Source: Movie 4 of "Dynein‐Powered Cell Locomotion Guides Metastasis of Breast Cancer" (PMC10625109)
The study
The authors place human breast cancer cells on flat gels printed with thin collagen lines that imitate aligned tissue fibres, and use drugs to test how different cytoskeletal motors contribute to cell adhesion, shape and movement.

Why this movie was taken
To follow the same living cells before and after blebbistatin, an inhibitor of non-muscle myosin II (actomyosin contractility); the stated working concentration is 25 µM. The cells are MDA-MB-231, a metastatic triple-negative line, on a soft gel (G′ = 8.6 kPa). Transmitted-light view in grey; cells carry no fluorescent marker. In the lower-right part of the frame the collagen type-1 grid is overlaid in green: 1 µm-wide lines, 15 µm apart, in two sets crossing at 22°, long axis vertical. The label at top left reads "Control" at the start and "Blebbistatin added" later; the exact time of addition is not given in the text. The printed clock runs from 0 to 2 h 4 min 30 s, probably about 30 s per frame. Scale bar 75 µm. The caption mentions arrows.

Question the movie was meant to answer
Do the shape, attachment and movement of cells on the collagen grid change after blebbistatin is added, and if so how and when?

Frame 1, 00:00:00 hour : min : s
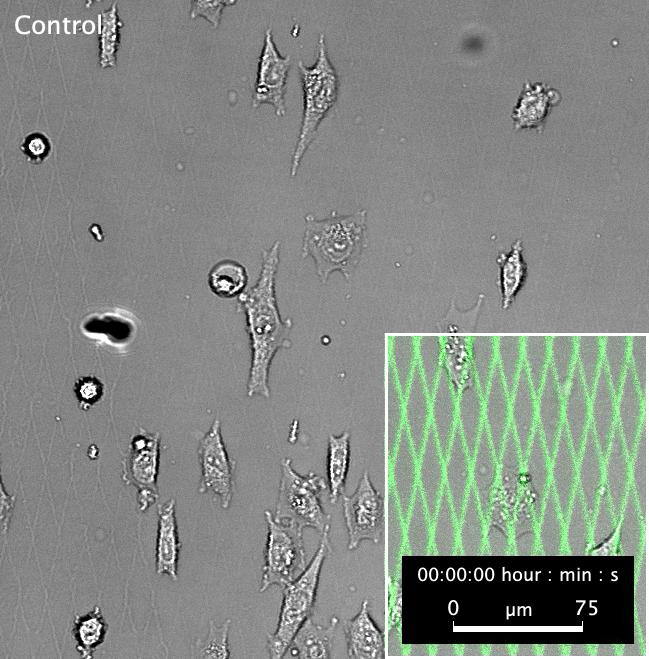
These MDA-MB-231 breast cancer cells can grip the soft gel mainly where collagen is printed, so the crossing lines decide where adhesions form. In cells like these, integrins bind collagen and couple it to actin; actin polymerisation pushes protrusions along the lines, while non-muscle myosin II slides actin filaments to tension the cortex, load the adhesions and retract the rear. Blebbistatin blocks myosin II's force-producing cycle, so the experiment asks which aspects of shape, attachment and movement depend on contractility.

The cells are still untreated ("Control"), and most are attached and polarised along the grid's long axis, as spindles or narrow quadrilaterals, the longest about 90 µm. Many are pinned at pointed corners with inward-curving edges between them, the shape expected when a contractile cortex pulls against discrete adhesions; this suggests tension but does not measure it. A broader cell near the centre has several such corners, so it probably holds several lines at once. Other cells are compact and highly refractile, probably weakly attached, dividing or dying, and one compact cell carries a rounded bulge that may be a bleb, a pressure-driven protrusion that would itself need myosin. A single frame cannot show movement, so these shapes are the baseline.

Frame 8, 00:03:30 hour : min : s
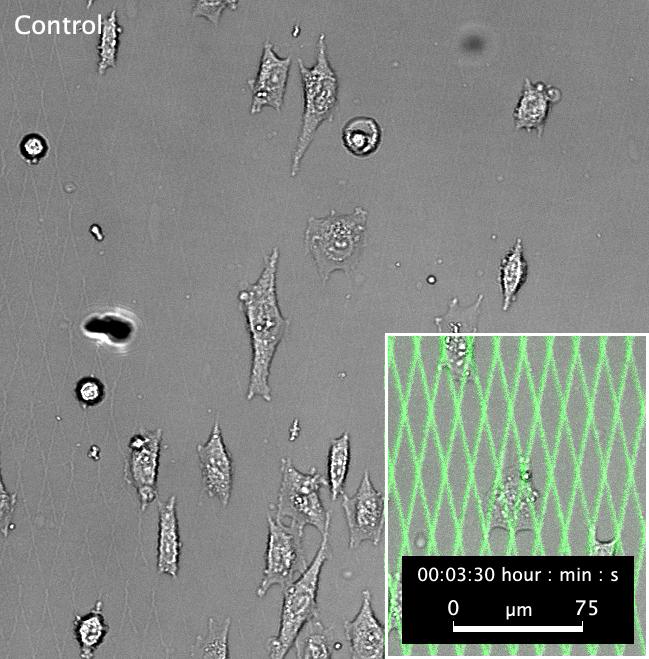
Still untreated, the attached cells are remodelling individual adhesions while mostly keeping their elongated shape. The left cell of the upper pair pulls back its upper tip by about 8 µm and is left with a concave edge between two corners. In the grid overlay, the lowest cell similarly loses a long spike, ending in an inward-curved edge, while the uppermost cell draws in its lower end by roughly 8 µm. Elsewhere, a spindle at the lower edge advances its upper tip a few micrometres. Release of a loaded adhesion followed by actomyosin recoil, alongside actin-driven extension, would explain this, though neither force is measured.

The round body beside the central spindle travels about 110 µm, too fast for crawling, so it is probably a detached, dying cell carried by the medium. The compact cell's bulge persists throughout, making a typical short-lived bleb less likely than I suggested. These retractions are the control activity to compare after blebbistatin.

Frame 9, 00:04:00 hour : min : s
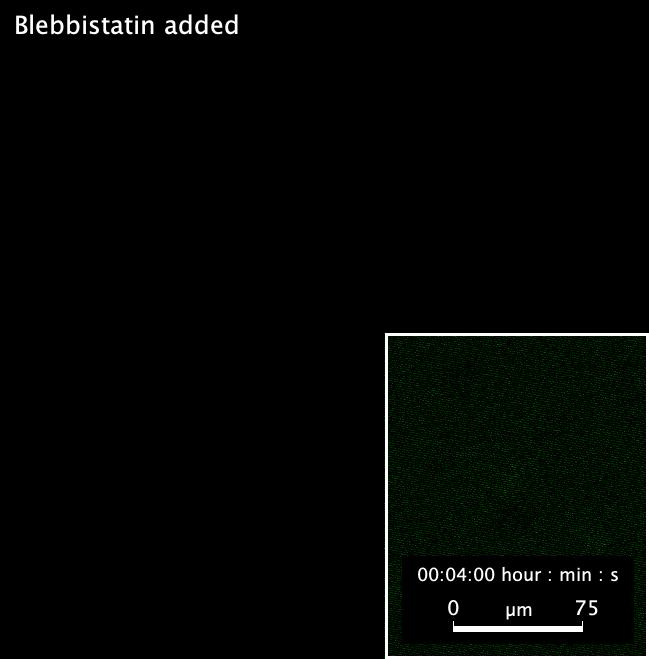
The cells now meet blebbistatin: the label switches to "Blebbistatin added" between 3 min 30 s and 4 min, which dates the addition and ends the untreated baseline after only about four minutes. The field is dark, probably because the light path was interrupted while the drug went in, so this frame shows nothing about cell shape or attachment, and the disappearance of the cells is not a response.

From other work, blebbistatin crosses the membrane and holds myosin II heads with ADP and phosphate bound, a state that grips actin weakly. The motors then stop pulling, while actin polymerisation can continue. If tension shapes these cells, their inward-curved edges should relax and their rears should become slow to retract, probably within minutes. Adding liquid can also shift loosely attached cells, so displacement of rounded cells in the next frames would not by itself show a drug effect.

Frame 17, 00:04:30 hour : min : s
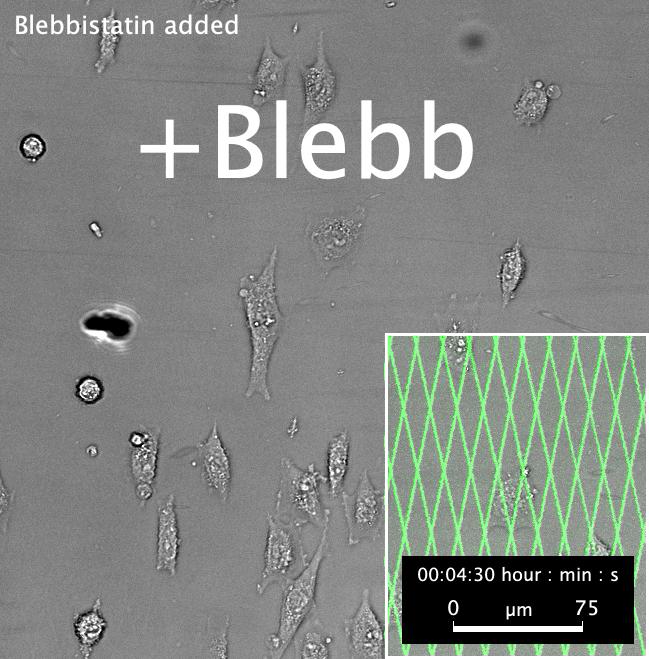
The cells come through the addition still attached and polarised, so at the first view after blebbistatin they have not rounded up, detached or collapsed. The central spindle keeps its long tapered upper end and its forked lower end, with an inward curve between the two corners. The upper pair still ends in pointed tips, and the broad cell near the centre remains spread. Their adhesions therefore survived the liquid exchange, and these curved edges suggest that the cortex still carries tension, or that the actin network has not yet relaxed.

This is probably too early for a full effect: the drug must mix through the medium, enter the cells and trap enough myosin II heads before existing tension dissipates. The clock puts the cells only about 30 s past the dark frame, though a pause for the addition may not be counted. This view is best used as the starting shape for the drug response.

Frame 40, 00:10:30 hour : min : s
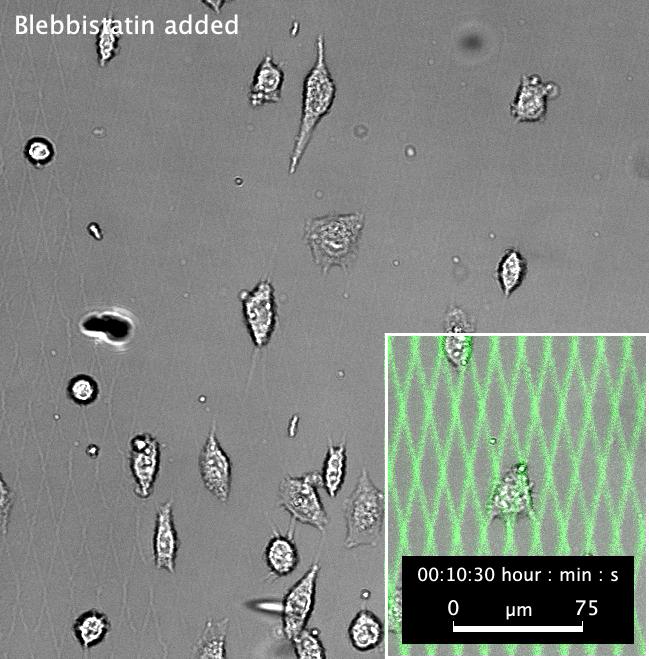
The cells are losing their extended ends and contracting toward compact bodies, quickly and unevenly. The central spindle, still long at 5 min, shortens from about 88 to 38 µm by 8 min 30 s, then changes little. It leaves a thin strand below, probably a retraction fibre still held on collagen. Two cells in the lower group round up by 6 min 30 s, one with fine spikes still attached. The broad central cell stays spread with concave edges, and the right cell of the upper pair keeps both long ends. A focus shift exaggerates the bright, dark-rimmed look, but not the shortening.

This weakens my prediction of slow retraction. Perhaps adhesions released before myosin II was fully blocked, so residual tension pulled the ends in; membrane and cortical elasticity or microtubule motors could also contribute. A shock from the added liquid or solvent remains possible, since this movie shows no vehicle control.

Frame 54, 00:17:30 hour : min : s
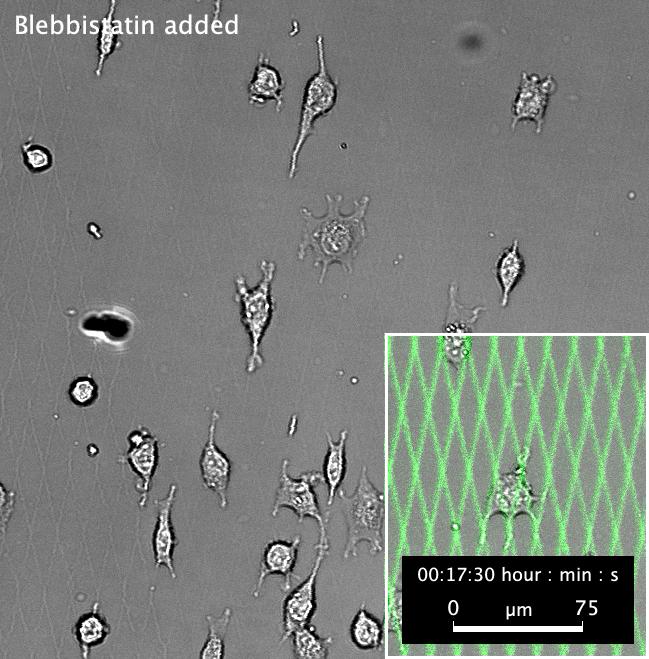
The cells have switched from shrinking to sending out thin arms along the collagen, so the earlier collapse was transient. From about 13 min, some nine minutes after addition, the overlay cell grows separate legs, each following a collagen line, while bare gel between them stays uncovered. The central spindle re-extends from about 38 to 64 µm, with two arms above and one, ending in two small lobes, below. Its first arms lengthen along the thin strands it left behind when it collapsed, so retained adhesions probably guide the regrowth. The broad cell becomes star-shaped. Even rounded cells put out short processes, yet most cell bodies hardly move.

Actin polymerisation, probably with microtubules inside the arms, can extend a cell more easily once myosin II no longer tensions the cortex. On similar collagen grids, blebbistatin makes other breast cancer cells dendritic, with arms that follow the lines and need Arp2/3-driven actin branching [PMC6244288]. Recovery from the addition shock could explain re-spreading, but less readily the new branching.

I read inward-curved edges as signs of myosin tension; their deepening here shows that arms growing along lines, plus membrane tension, may also make them.

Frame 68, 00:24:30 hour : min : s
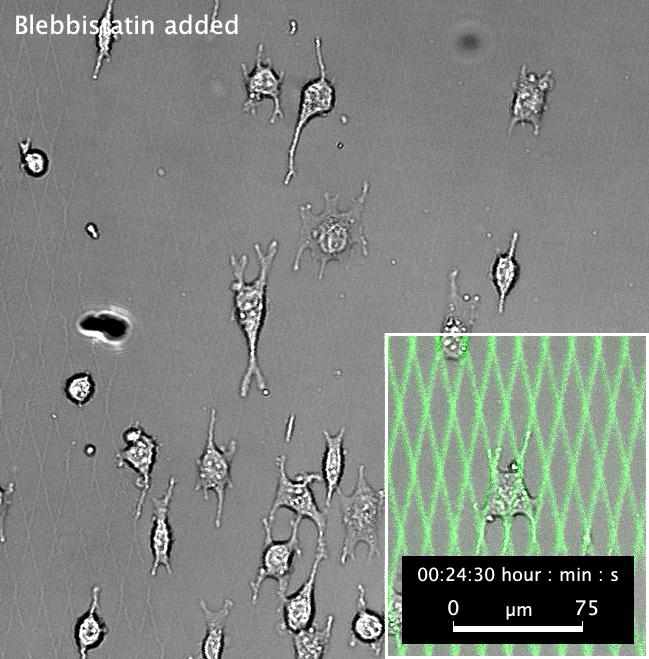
The cells keep building separate arms, and these now fork, probably where the collagen lines cross. The central spindle lengthens from about 64 to 91 µm, regaining its pre-collapse length, with its body nearly still. Each end advances roughly 1.5 to 2 µm per minute. The two lobes at its lower tip lengthen into narrow prongs that end about where its lower corners lay before the collapse, and both upper arms fork too, as expected if each tip follows both lines at a crossing. The overlay cell keeps its lower legs while a second upper arm appears by about 20 to 21 min and its first lengthens. Several compact cells also sprout arms; one in the lower group reaches the cell above it.

Extension and adhesion therefore still work in the drug. Probably actin polymerisation drives each tip locally, with microtubules supporting the shafts, while weakened contractility no longer makes arms compete or pulls in losing branches. The right cell of the upper pair barely lengthens, but its lower process thins beside a rounder body, so responses differ. Simple re-spreading explains the regained length, but less easily the growing number of arms.

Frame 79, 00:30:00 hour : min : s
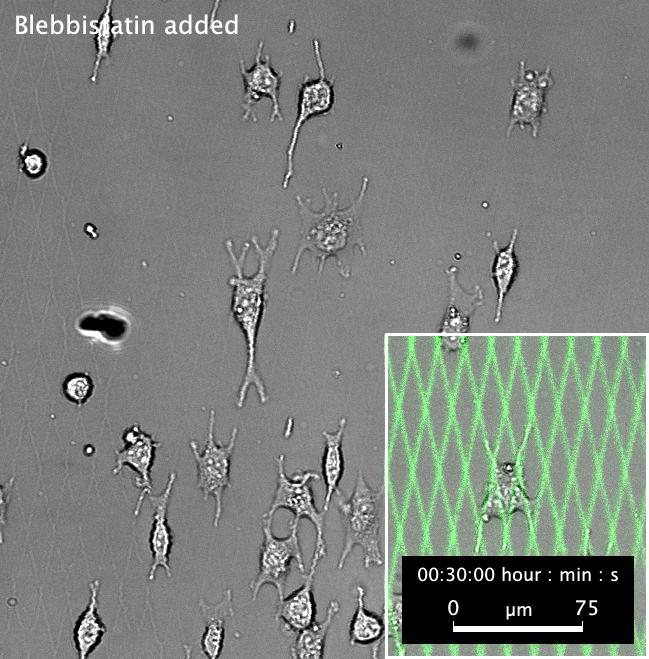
The cells keep extending in the drug, and some are now also spreading their bodies. The central spindle lengthens from about 91 to 101 µm, past its pre-collapse length, so recovery from the addition shock alone explains it less well. Its tips advance only about 1 µm per minute, slower than before, while its upper arms deepen into separate prongs. The overlay cell's two upper arms each gain about 5 µm along collagen.

One rounded cell in the lower group flattens into a polygon between established arms, losing its bright, dark-rimmed outline. Continued actin assembly and new adhesions, against a softer cortex, would allow this.

Bodies mostly stay in place, but the cell at the overlay's upper edge broadens its upper process into two arms and moves its body a few micrometres toward them, so some forward movement remains possible. Slower growth could mean that membrane tension or membrane supply now limits the arms. The most compact cells stay round, perhaps because their adhesion is poor.

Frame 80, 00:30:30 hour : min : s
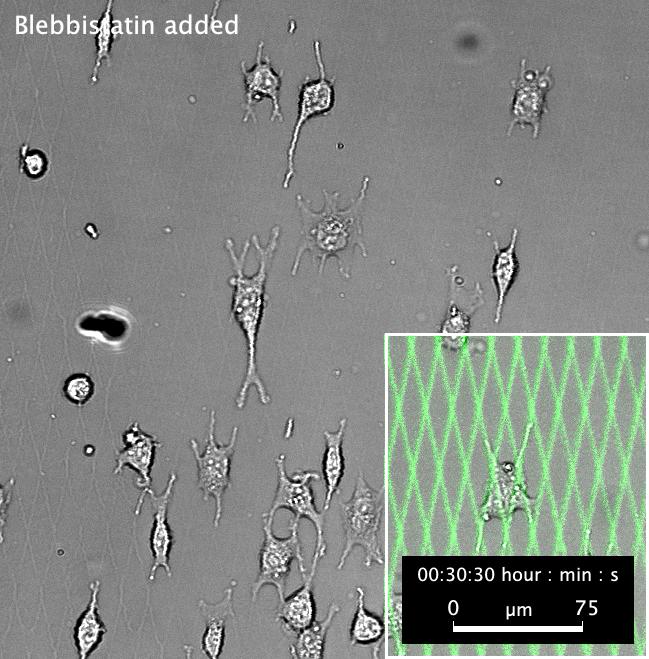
The cells hold their branched, arm-bearing shapes over these 30 seconds, with no clear change in length, attachment or body position. At the recent tip speed of about 1 µm per minute, an arm would gain only about 0.5 µm, too little to separate from frame-to-frame flicker, so the stillness does not show that growth has stopped.

It does argue against fast retraction. At the rate of the earlier collapse, the central spindle would have shortened by several micrometres, yet its upper prongs and lower fork stay in place, as do the overlay cell's arms on their collagen lines. The adhesions at the tips are therefore holding, probably under low load because myosin II is inhibited, though the movie measures no force. The cell at the overlay's upper edge has a fainter forked process, but a small drifting body and slight defocus make that too uncertain to call a withdrawal.

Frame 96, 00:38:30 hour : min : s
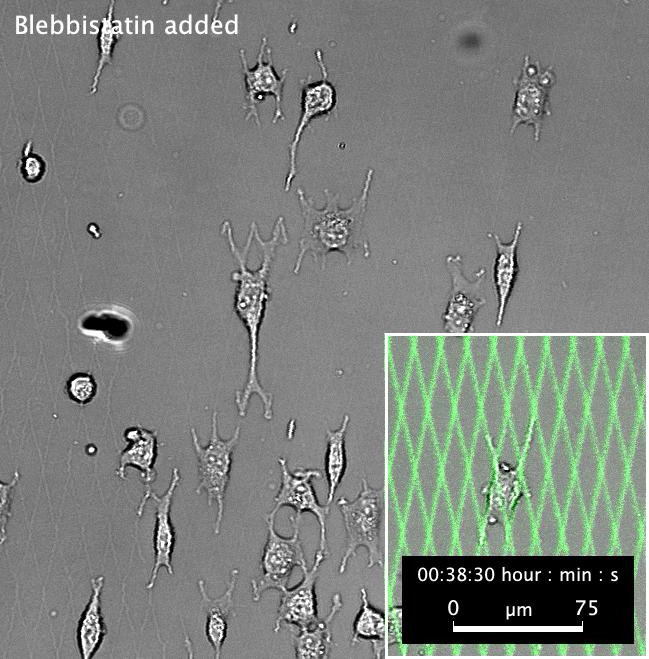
The cells continue to extend in the drug, but can also withdraw individual arms, so remodelling now runs both ways. The overlay cell keeps its two upper arms and lower-left leg while its lower-right corner draws in by about 12 µm between 30 min 30 s and 36 min, narrowing the body. The right cell of the upper pair also loses about 5 µm of its upper process. I suggested that losing branches are no longer pulled in; that was too strong. Adhesion loss followed by elastic recoil, dynein, or residual myosin II could do this, and the movie cannot separate them.

Elsewhere, the central spindle lengthens from about 104 to 115 µm, each tip advancing below 1 µm per minute. Another rounded lower-group cell flattens into an armed polygon, supporting progressive spreading. The cell at the overlay's upper edge shifts several micrometres toward its persistent forked process, with its rear following, so limited translocation remains possible in the drug.

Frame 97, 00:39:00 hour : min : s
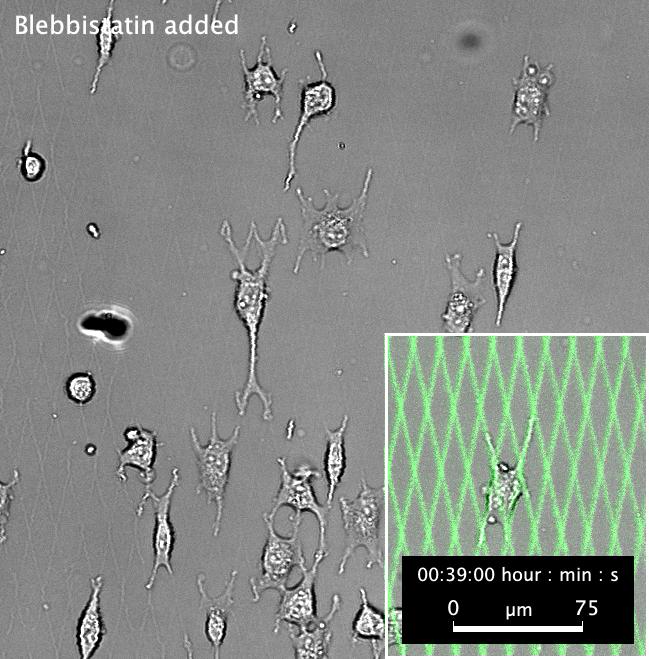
The cells hold their branched shapes over these 30 seconds, with no clear change in length, attachment or body position. In the overlay cell, both upper arms and the lower-left leg stay on their collagen lines, and the withdrawn lower-right corner neither recoils further nor regrows. That loss therefore looks local, with the remaining adhesions still holding the cell. The central spindle also keeps its upper prongs and lower fork. At its recent tip speed, below 1 µm per minute, growth would add less than 0.5 µm, so slow extension may be continuing unseen.

The one possible exception is the uppermost cell of the linked lower group, whose short upper-right process changes from a distinct flat arm to a blurred, folded-looking patch. This could be membrane ruffling, driven by actin assembly and possible without myosin II, or a tip lifting off the gel. One frame cannot separate these from passing debris, so I would not yet count it as a withdrawal.

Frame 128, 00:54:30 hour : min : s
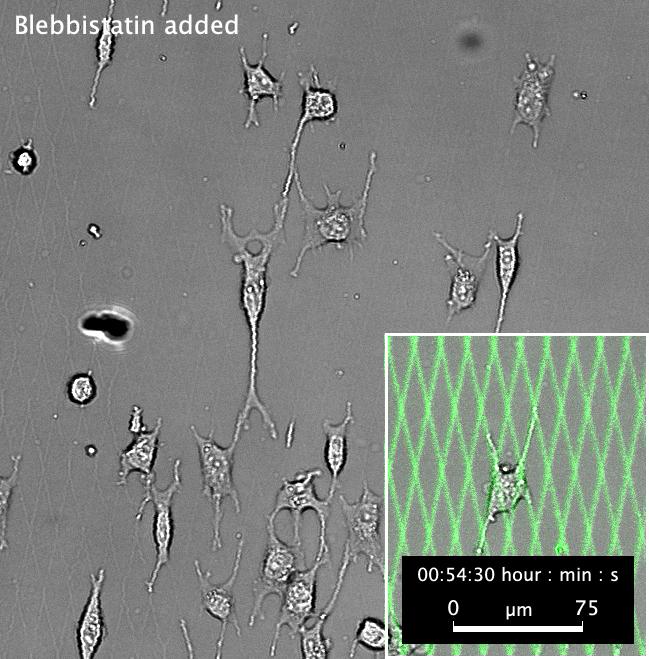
The cells are still lengthening in the drug, and the clearest new behaviour is that some bodies now travel after their arms. The cell above the overlay moves about 12 µm toward its forked front (roughly 0.8 µm per minute), and a small cell near the lower edge flattens and advances about 14 µm behind two growing arms, while thin legs trail behind it. My view that bodies mostly stay put therefore needs narrowing: many do, but slow translocation is possible. Actin-driven spreading with elastic pull from the arms could move them, as could residual myosin II.

The central spindle grows from about 115 to 133 µm. Its middle upper prong is lost into a web between the outer arms, leaving a round gap by about 49 min 30 s, and its ends now meet neighbouring processes, although overlap cannot be told from true junctions.

Remodelling remains two-way: the right cell of the upper pair replaces its long upper process with several short spikes, while its lower process persists.

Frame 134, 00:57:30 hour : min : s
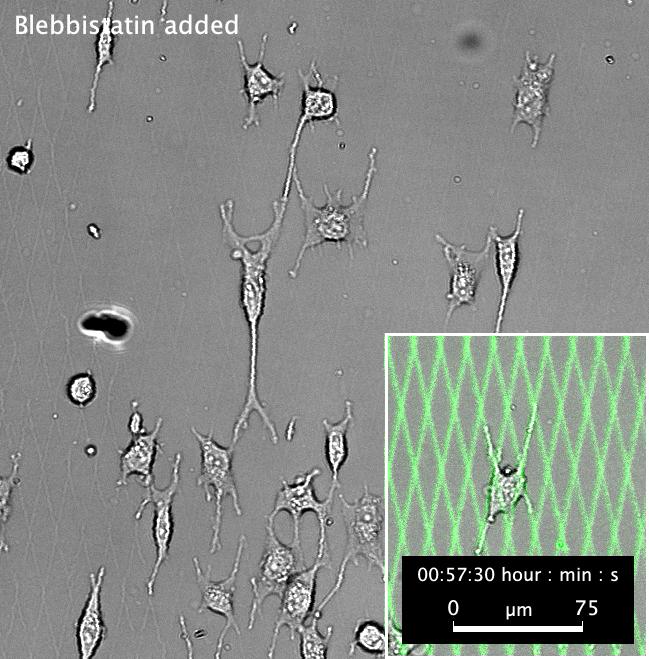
The cells keep adding arm length after nearly 55 minutes in the drug, so tip growth has not stalled, though it differs between arms. In the overlay cell, the upper-left arm gains about 4 µm (roughly 1.5 µm per minute) and the upper-right only about 2 µm, both along collagen lines. Its lower-right side, which withdrew earlier, now has a distinct leg lengthening along a line, so losing an arm does not leave that side unable to protrude. Local actin assembly and new adhesions would explain this; neither is labelled.

The cell above the overlay shifts its body about 4 µm further toward its fork while the membrane between its two front arms fills in and its thin rear stays attached. The small cell near the lower edge also moves a few micrometres forward. Spreading between anchored arms may therefore help carry these bodies.

The central spindle gains only 2 to 4 µm; the gap below its upper web flattens from round without clearly widening, consistent with the web being stretched or remodelled between the arms.

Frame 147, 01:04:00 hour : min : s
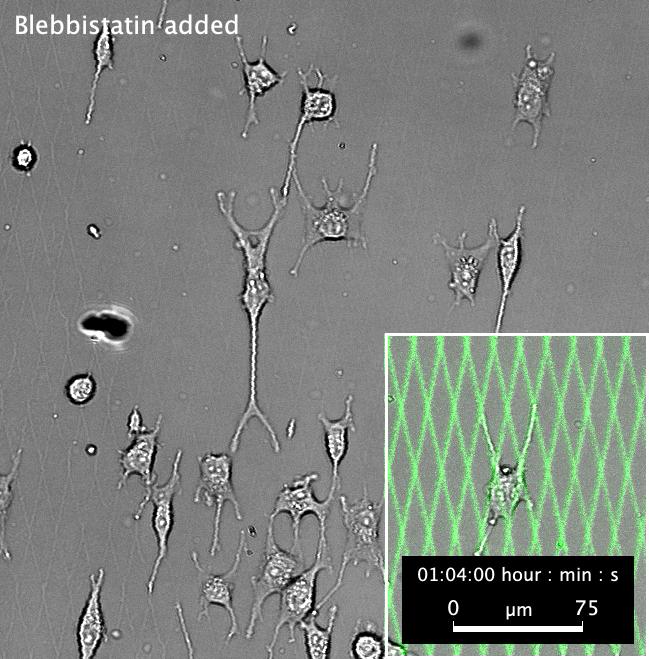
The cells now show that losing an arm can be faster than growing one, even with myosin II inhibited. The lower-group cell just below the central spindle's left foot pulls in an upper process of about 15 µm, mostly between 58 min 30 s and 1 h, leaving a blunt edge while its lower legs hold and extend. Its body then shifts about 6 µm toward those legs. Local adhesion failure followed by elastic recoil fits best, though dynein or residual myosin II could add force. In the overlay cell, the lower-right leg shortens by only about 3 µm and the upper-left arm advances about 9 µm along collagen.

The central spindle gains roughly 10 µm at its two ends together, and its upper tips stay divided. The gap below its upper web narrows as the bases of the two arms draw together. Its left foot is not dragged back as the neighbour withdraws but advances a little, so this contact was probably overlap rather than a firm junction.

The cell beneath the printed label extends its lower process by about 7 µm, about 1 µm per minute, while its body follows by only about 3 µm. The small cell near the lower edge still creeps upward behind its arms, supporting slow, arm-led translocation in the drug.

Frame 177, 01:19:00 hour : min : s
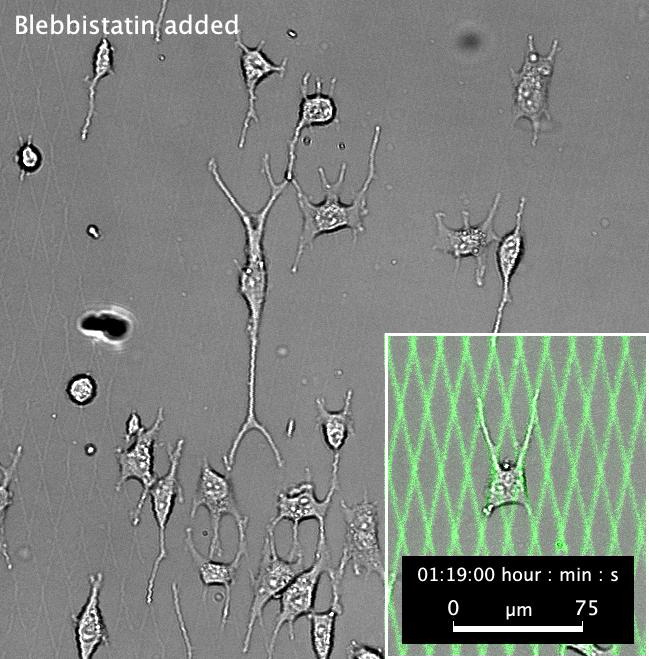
The cells still extend along collagen more than an hour into the drug, while whole-cell shifts and rear withdrawal become clearer. The central spindle lengthens from about 149 to 180 µm, its upper-left arm gaining nearly 20 µm (about 1.3 µm per minute) while its body shifts only a few micrometres. The gap below its upper web closes almost completely as the arm bases merge into one thick stalk, leaving a clean fork above it. This continued growth weakens my idea that membrane supply was becoming limiting.

The overlay cell's upper arms each gain 8 to 9 µm, but its long lower-left leg comes in by about 25 µm, mostly after 1 h 14 min and fastest between 1 h 16 min 30 s and 1 h 17 min 30 s (roughly 7 µm per minute), then more slowly. The body had stayed in place for some 15 minutes and starts forward at about 0.5 µm per minute as this leg gives way, so the leg may have been holding it. Adhesion failure with elastic recoil fits, though dynein or residual myosin II remains possible.

The broader cell of the pair above the overlay shifts nearly 20 µm toward its upper arms, still trailing a leg. Two lower-group cells, one above the other, creep toward each other by about 8 to 12 µm each, so bodies can move while some legs still hold.

